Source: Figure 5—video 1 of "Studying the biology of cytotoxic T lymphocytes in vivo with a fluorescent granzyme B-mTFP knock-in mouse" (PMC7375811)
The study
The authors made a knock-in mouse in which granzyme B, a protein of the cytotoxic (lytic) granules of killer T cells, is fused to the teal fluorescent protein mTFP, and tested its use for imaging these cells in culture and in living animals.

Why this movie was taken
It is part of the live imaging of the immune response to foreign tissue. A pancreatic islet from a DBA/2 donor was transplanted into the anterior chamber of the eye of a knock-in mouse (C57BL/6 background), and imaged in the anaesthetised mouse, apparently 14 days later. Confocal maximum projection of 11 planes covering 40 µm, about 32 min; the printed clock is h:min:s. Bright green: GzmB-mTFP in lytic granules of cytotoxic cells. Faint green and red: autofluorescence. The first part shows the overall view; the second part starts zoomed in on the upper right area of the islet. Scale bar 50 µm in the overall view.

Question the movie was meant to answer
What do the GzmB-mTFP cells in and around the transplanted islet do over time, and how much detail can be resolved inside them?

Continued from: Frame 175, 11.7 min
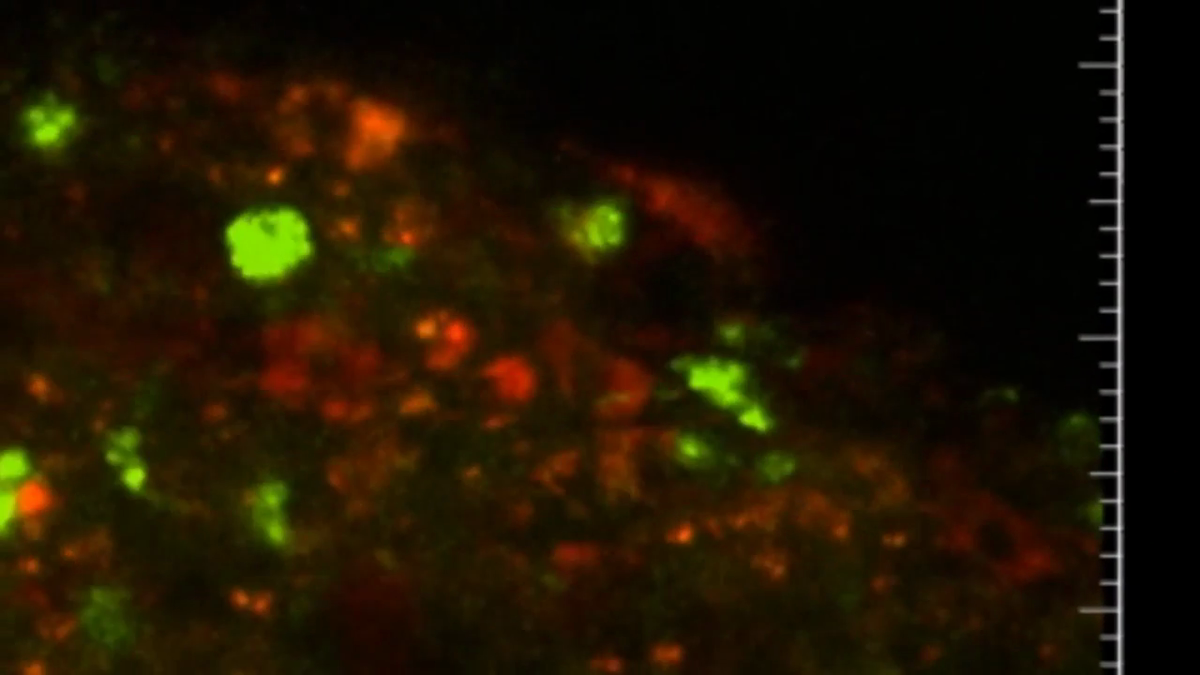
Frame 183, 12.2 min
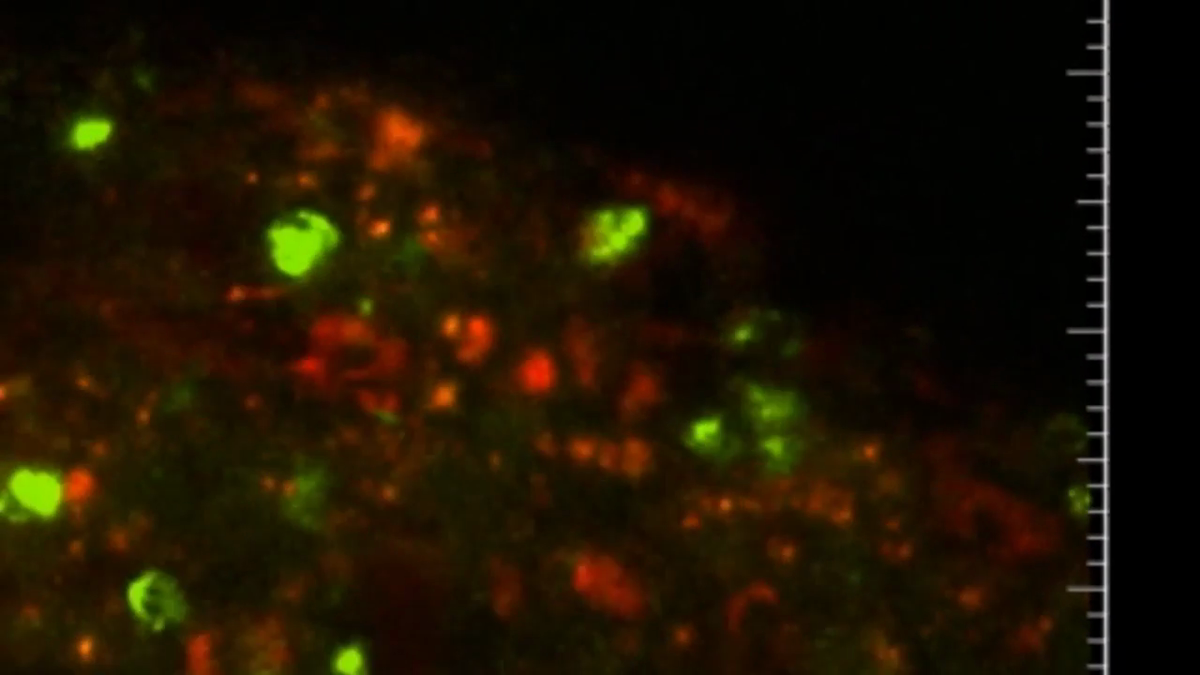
The lower margin cell continues along the margin while the brightest cell rearranges its contents without leaving its site. The lower cell broadens from its beaded form into a hooked one and advances about 5 µm in a minute of recording, its fastest stretch so far, then fades to diffuse patches at the last step.

In the brightest cell, a granule-poor gap opens on the side facing the graft edge and widens, leaving a thin GzmB-mTFP rim there and the dense mass opposite. This probably reveals an off-centre nucleus with granules packed to one side; cell rotation could look the same, and no synapse is established. The upper margin cell regains bright clusters and elongates, so its earlier dimming was not lasting granule loss.

As the lower cell fades, the deeper haze sharpens into a granule-lined ring around a dark centre and new autofluorescent bodies appear, so a depth shift probably contributes. The isolated chain of clusters vanishes as abruptly as it came, leaving its migration unproven.

Another bright cell rounds up against an autofluorescent body with almost no gap in projection, consistent with contact or adhesion. No target visibly dies.

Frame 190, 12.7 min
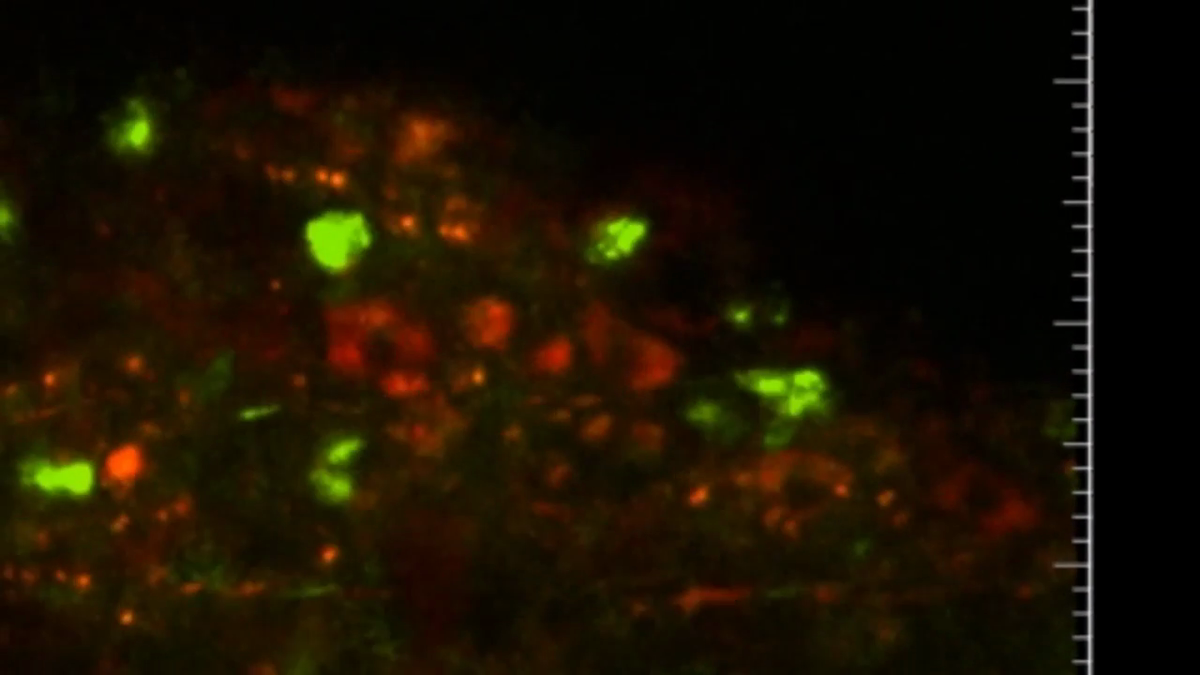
The cytotoxic cells keep reshaping around their sites, while part of this change is the tissue moving through the imaged depth. The ring-shaped cell deep in the graft disappears together with nearby autofluorescent bodies, so it was probably carried out of view rather than leaving or dying. The lower margin cell regains bright GzmB-mTFP, so its last fading was not lasting granule loss; it then draws into an irregular, elongated form.

The brightest cell fills its granule-poor gap within one step, so that asymmetry was transient, from granule movement, cell rotation or depth. A streak beside it toward the graft interior lasts one frame while other horizontal streaks appear, so motion smear is as likely as a protrusion. The upper margin cell extends thin points inward, then becomes compact again, probably by probing and retraction.

The cell beside the autofluorescent body lengthens and now sits a few micrometres from it, weakening the earlier inference of firm adhesion. Farther in, a haze resolves into separate granule-bearing patches. No target visibly dies.

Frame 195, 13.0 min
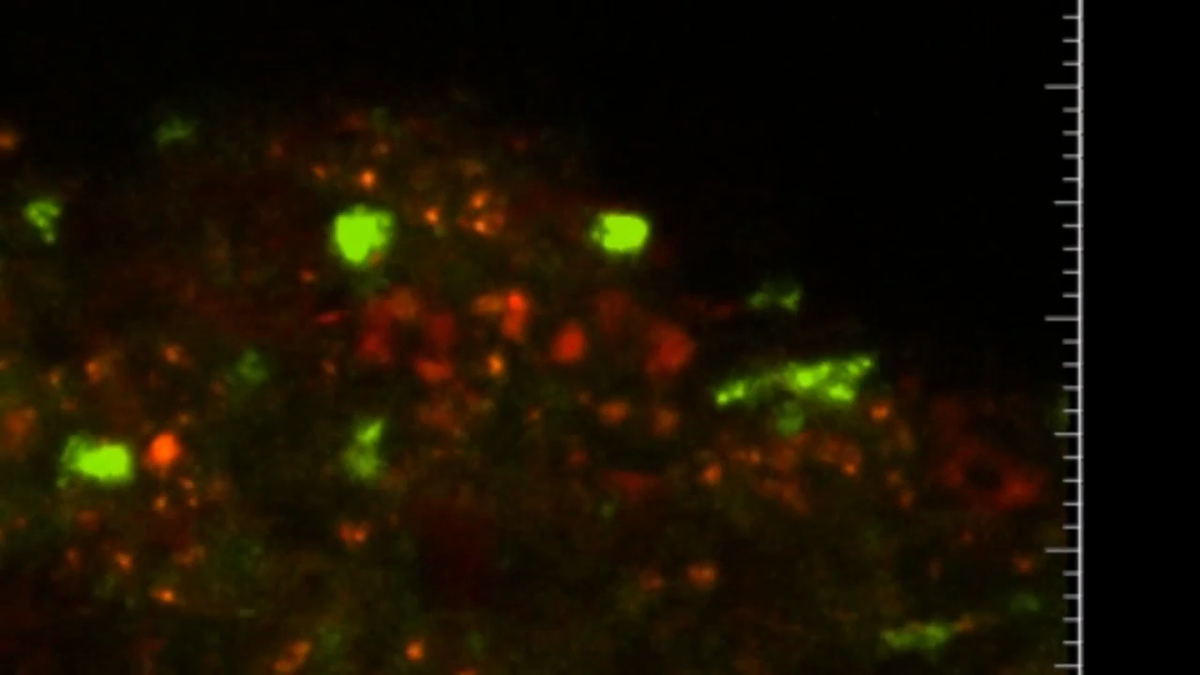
The lower margin cell makes the largest shape change as it crawls on. Its GzmB-mTFP first surrounds a darker centre, probably the nucleus, while the dim patch toward the graft interior sharpens. Both then line up into a beaded, slanted band about 28 µm long, roughly three times as long as its rounded neighbours are wide. The interior patch has kept the same site since the enlarged view began, while the bright cell crawled past it, so the band is most likely two cells end to end, with the crawling cell drawn out between them. Smear may add length, since nearby autofluorescence is streaked too.

The upper margin cell goes the other way, contracting from an elongated, clustered form through a notched one into a compact body whose granules merge.

The brightest cell mostly drifts with the tissue. The cell beside the autofluorescent body broadens and drifts with it, 3–4 µm apart, so continued local confinement remains plausible.

Autofluorescence along the upper margin fades as the band forms, so tissue is shifting in depth at that moment. Deeper, the two-patch cell fades and returns as nearby autofluorescence does, and another cell dims as an autofluorescent body vanishes. Depth shift explains both better than degranulation. No target visibly dies.

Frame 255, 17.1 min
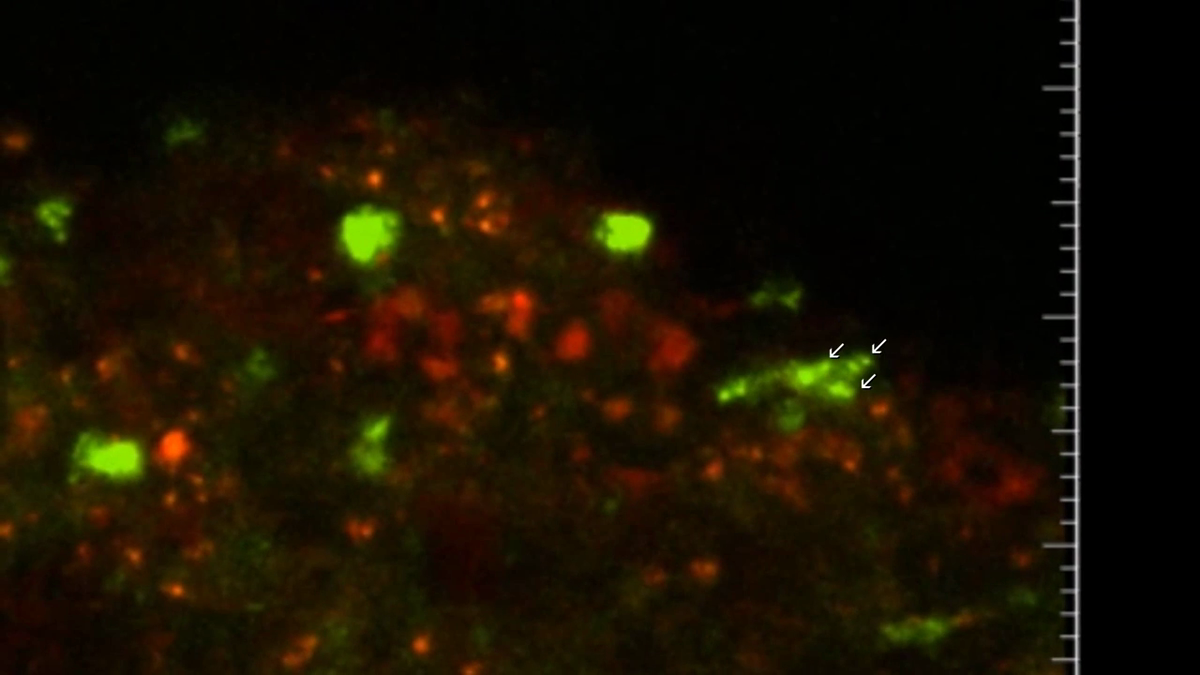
The cells' behaviour cannot be followed here, because every labelled cell and autofluorescent body keeps the same form apart from a slight uniform change in the view. The movie is holding one moment, about 13:43 on the overview's clock, so this stillness is not evidence of T cell arrest or stable contact.

The added arrows point to GzmB-mTFP spots in the band at the graft margin, all in its forked end nearer the graft edge, which is the crawling cell: one along the upper side, one at the tip and one on the lower branch. The authors are probably marking individual lytic granules. The spots are roughly a fifth as wide as a rounded neighbour, several times the 0.3 µm estimated for fusing granules in human T cells [PMC4546685], so optical blur or small clusters are also possible. Granules spread this way would fit a thin, crawling cell better than a tight cluster at a synapse. Whether they move, or are released, needs the movie to resume.

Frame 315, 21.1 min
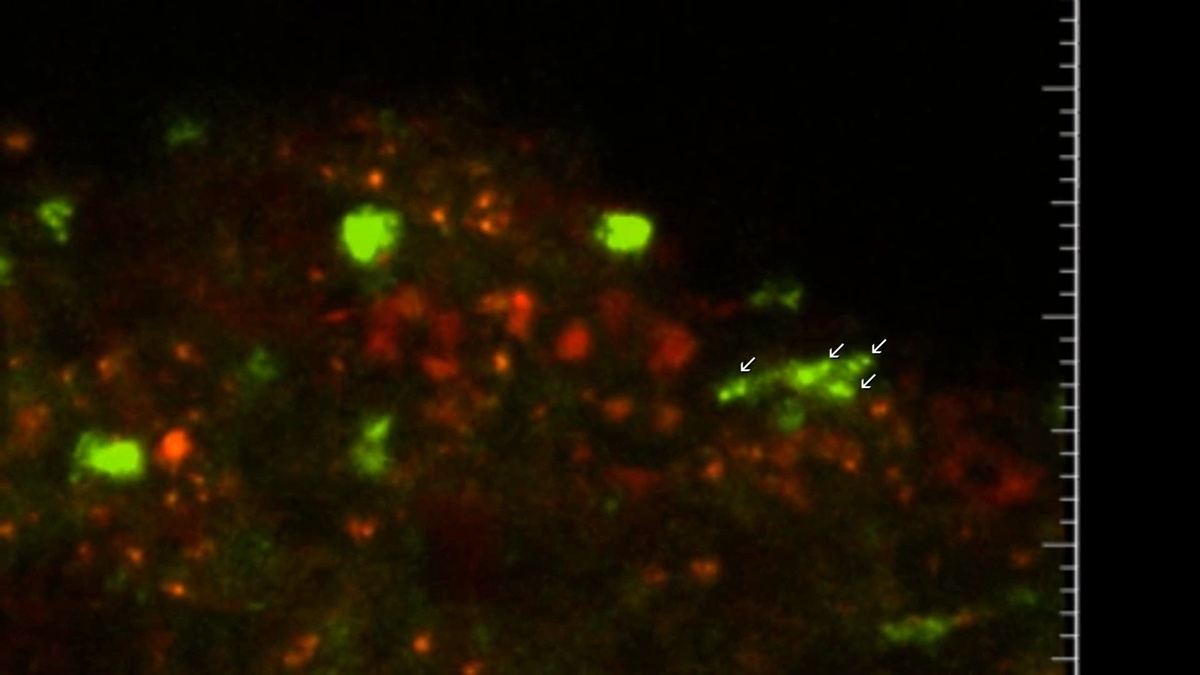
The cells show no biological change here: every GzmB-mTFP cell and autofluorescent body keeps its form and position, so the movie is still holding the same moment, and the stillness says nothing about arrest or adhesion.

What is new is a fourth arrow, on a GzmB-mTFP spot at the opposite, graft-interior tip of the margin band. That tip lies where a dim cell has sat since the enlarged view began, while the bright cell crawled past it. The marked spot therefore most likely belongs to this stationary neighbour, and the band, about 28 µm long, is probably two cells end to end. A single stretched cell remains possible, because no membrane marker shows where one cell stops.

In crawling T cells studied elsewhere, granules often gather near the centrosome behind the nucleus, and at a killing synapse they converge on the contact. The spots marked within the crawling cell's own forked end are more scattered than either arrangement, but that is a weaker sign of dispersal than spots at both ends of one body would be. Granule movement and release cannot be judged from a held image.

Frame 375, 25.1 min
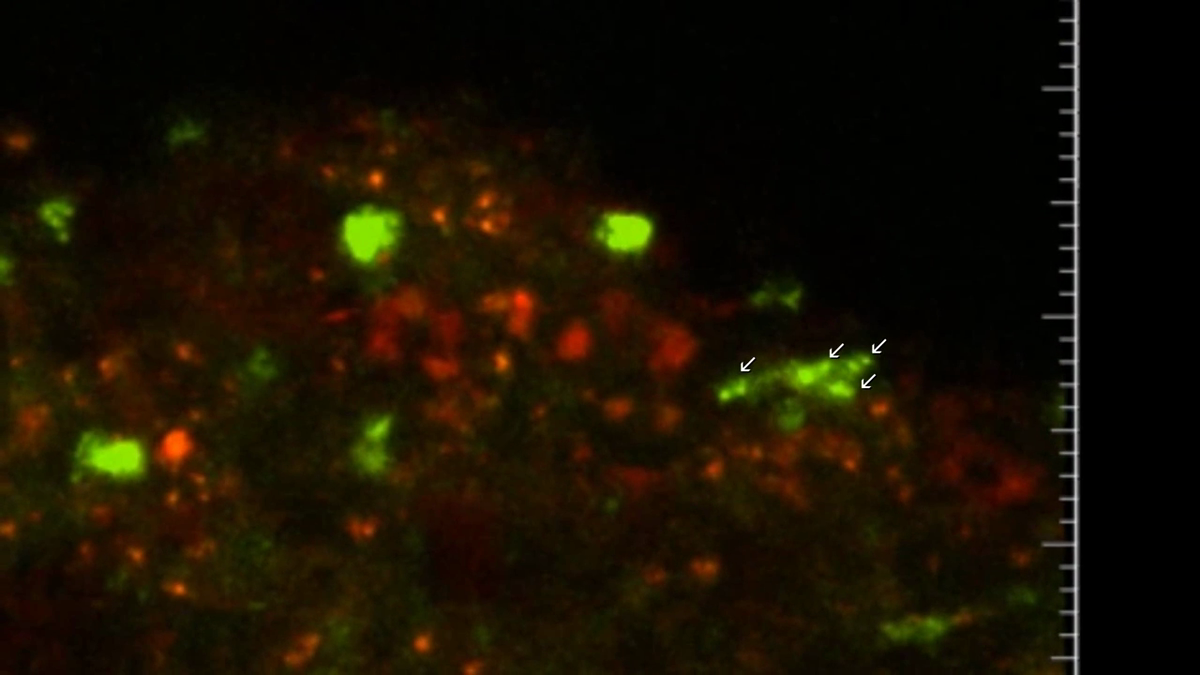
The cytotoxic cells show no biological change: every GzmB-mTFP cell, marked spot and autofluorescent body keeps its form and position, so the movie is still holding one moment. The four minutes on the label are not four minutes of cell behaviour and cannot be counted as arrest, stable contact or granule immobility.

The held image does show that granule packing differs between cells at the same instant. The crawling cell and the dim neighbour it lines up with at the margin have resolvable spots, whereas the cell near the autofluorescent body has a dense GzmB-mTFP mass on the side facing that body and looser patches behind. A crawling cell's granule cluster, an off-centre nucleus or granules polarised toward a target could each look like this. A gap of about 3 µm remains between the labelled mass and that body, whose identity is unknown, and no membrane marker shows whether they touch, so a synapse is not established.

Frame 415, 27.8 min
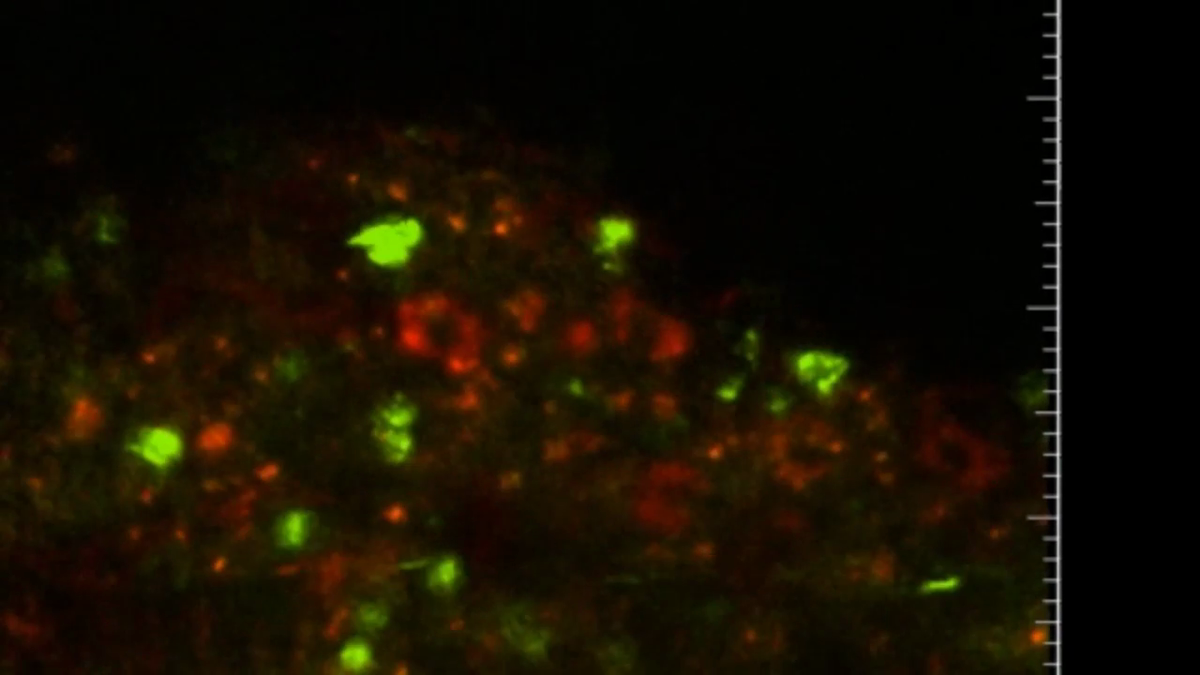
The T cells move again once the held moment ends, over about 2.5 min of recording, and the margin band comes apart. Its GzmB-mTFP first dims while still a band, then the end nearer the graft edge separates as a compact cell about 8–9 µm across, with granule clusters around a dark centre, probably the nucleus. Small patches remain at the graft-interior end, where a dim cell has sat throughout. The two-cell reading is therefore the likelier one, although a drawn-out tail or fragment could account for a second patch left between them.

The brightest cell goes from round to wedge-shaped at the last step, with a point along the graft, perhaps a new protrusion or uropod. The cell near the autofluorescent body rounds up and loses its dense side facing that body, with the gap of a few micrometres still open, so the earlier asymmetry was not a stable synapse.

Deeper, a granule-lined ring appears together with new autofluorescent bodies, favouring depth shift over arrival. No target visibly dies.

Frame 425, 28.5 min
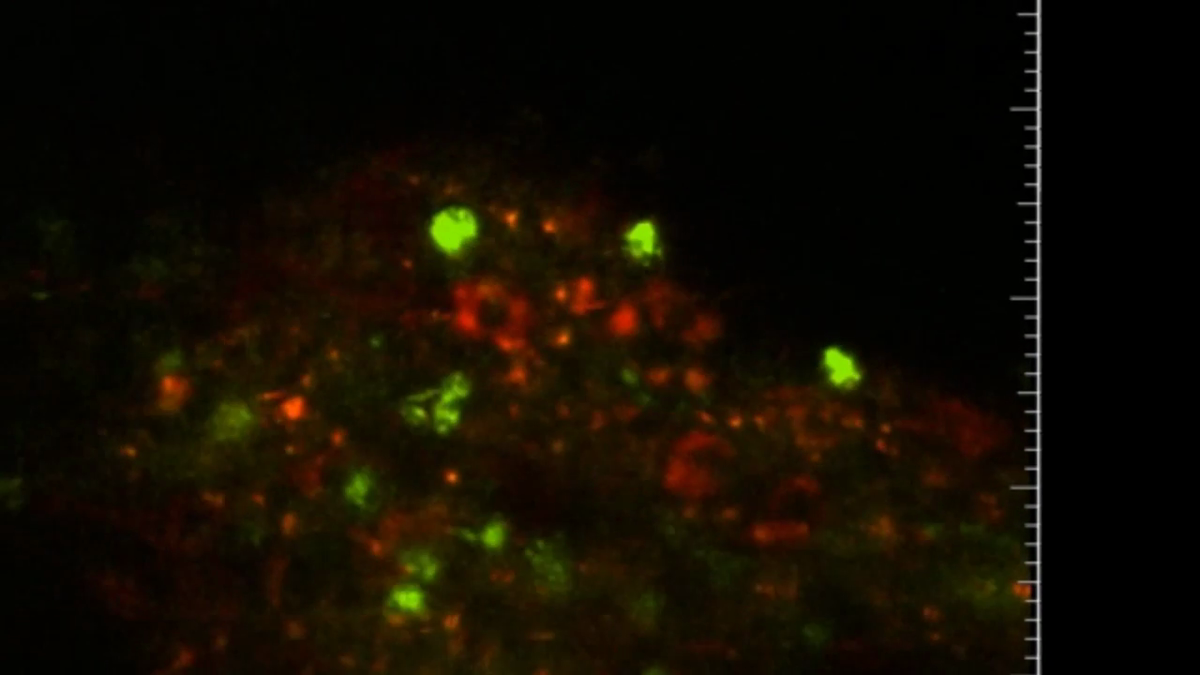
The infiltrating cells mostly hold their sites, with the clearest change in the granule-bearing cell inside the graft. Its GzmB-mTFP resolves into separate spots, then an arm of spots extends to one side, with dark gaps between. It is probably spreading a branched process and carrying granules or small clusters into it, though rotation or a second thin cell could look similar.

The brightest cell loses its point and rounds up, then for a single step long streaks lie beside it toward the graft's tip, and the next step it is round again. Such flickers on the same side could be quick protrusions, but a focal plane displaced by motion would look the same.

The margin's crawling cell compacts and elongates slightly, advancing only 2–3 µm. The small patches behind it vanish together with the other dim cells around them, while tissue toward the tip is also out of view, so they have probably left the imaged depth rather than been retracted.

The cell near the autofluorescent body blurs, briefly keeps a bright spot on the side facing it, then becomes a dim haze. The body persists, but the broad haze suggests the cell itself moved in depth; degranulation is possible but unproven, and no target visibly dies.

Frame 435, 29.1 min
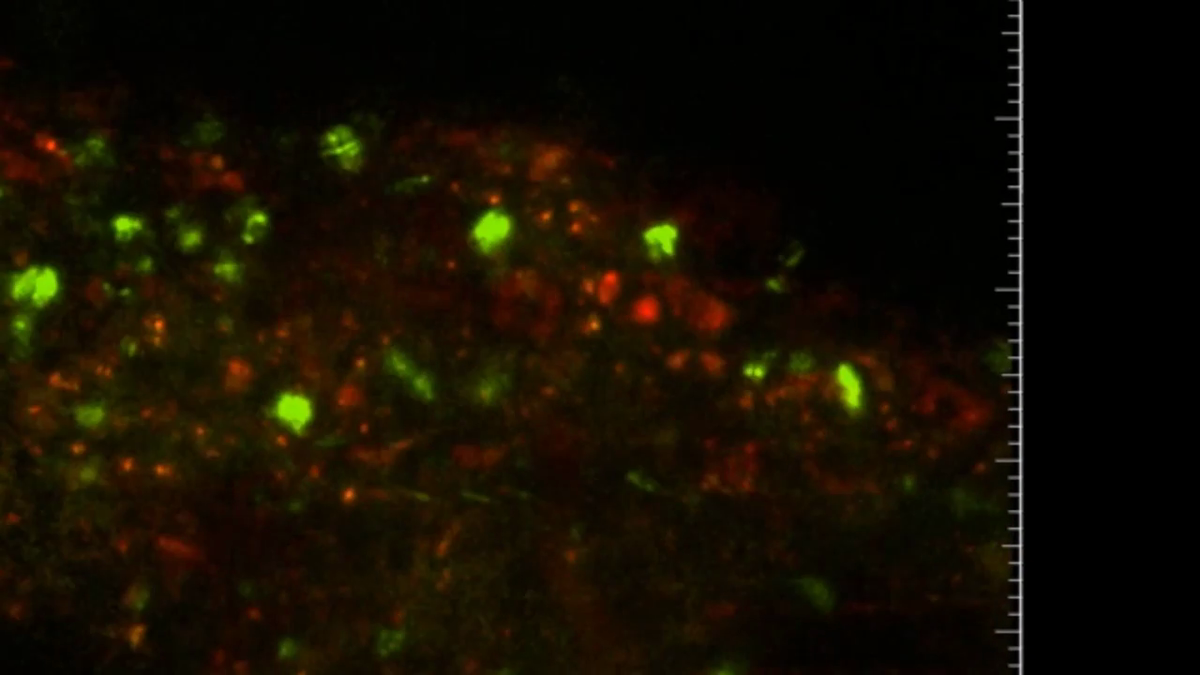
The lower margin cell resumes crawling, advancing 8–9 µm along the margin in about 2 min of recording, near 4 µm/min, as it stretches from compact to a narrow wedge. The upper margin cell becomes notched and the brightest more angular, both at their sites.

The cytotoxic cell near the autofluorescent body regains bright GzmB-mTFP in one step, first knobbly, then round and compact, so its earlier haze was not lasting granule loss. It probably moved out of the imaged depth and back, and a gap of about 7 µm now separates it from that body, so contact is still not shown.

The branched cell inside the graft fades to a haze, returns as a compact elongated body without its arm, then narrows and fades again. The arm may have been a retracted process, but rotation or a second thin cell in another plane would look the same.

In the last step the graft's tip comes back with many labelled cells and its autofluorescence, and the patches behind the lower margin cell brighten again near their old site. Tissue returning to the imaged depth explains this better than sudden recruitment, and it shows the patches belong to a cell that stayed behind, not to a retracted tail. No target visibly dies.

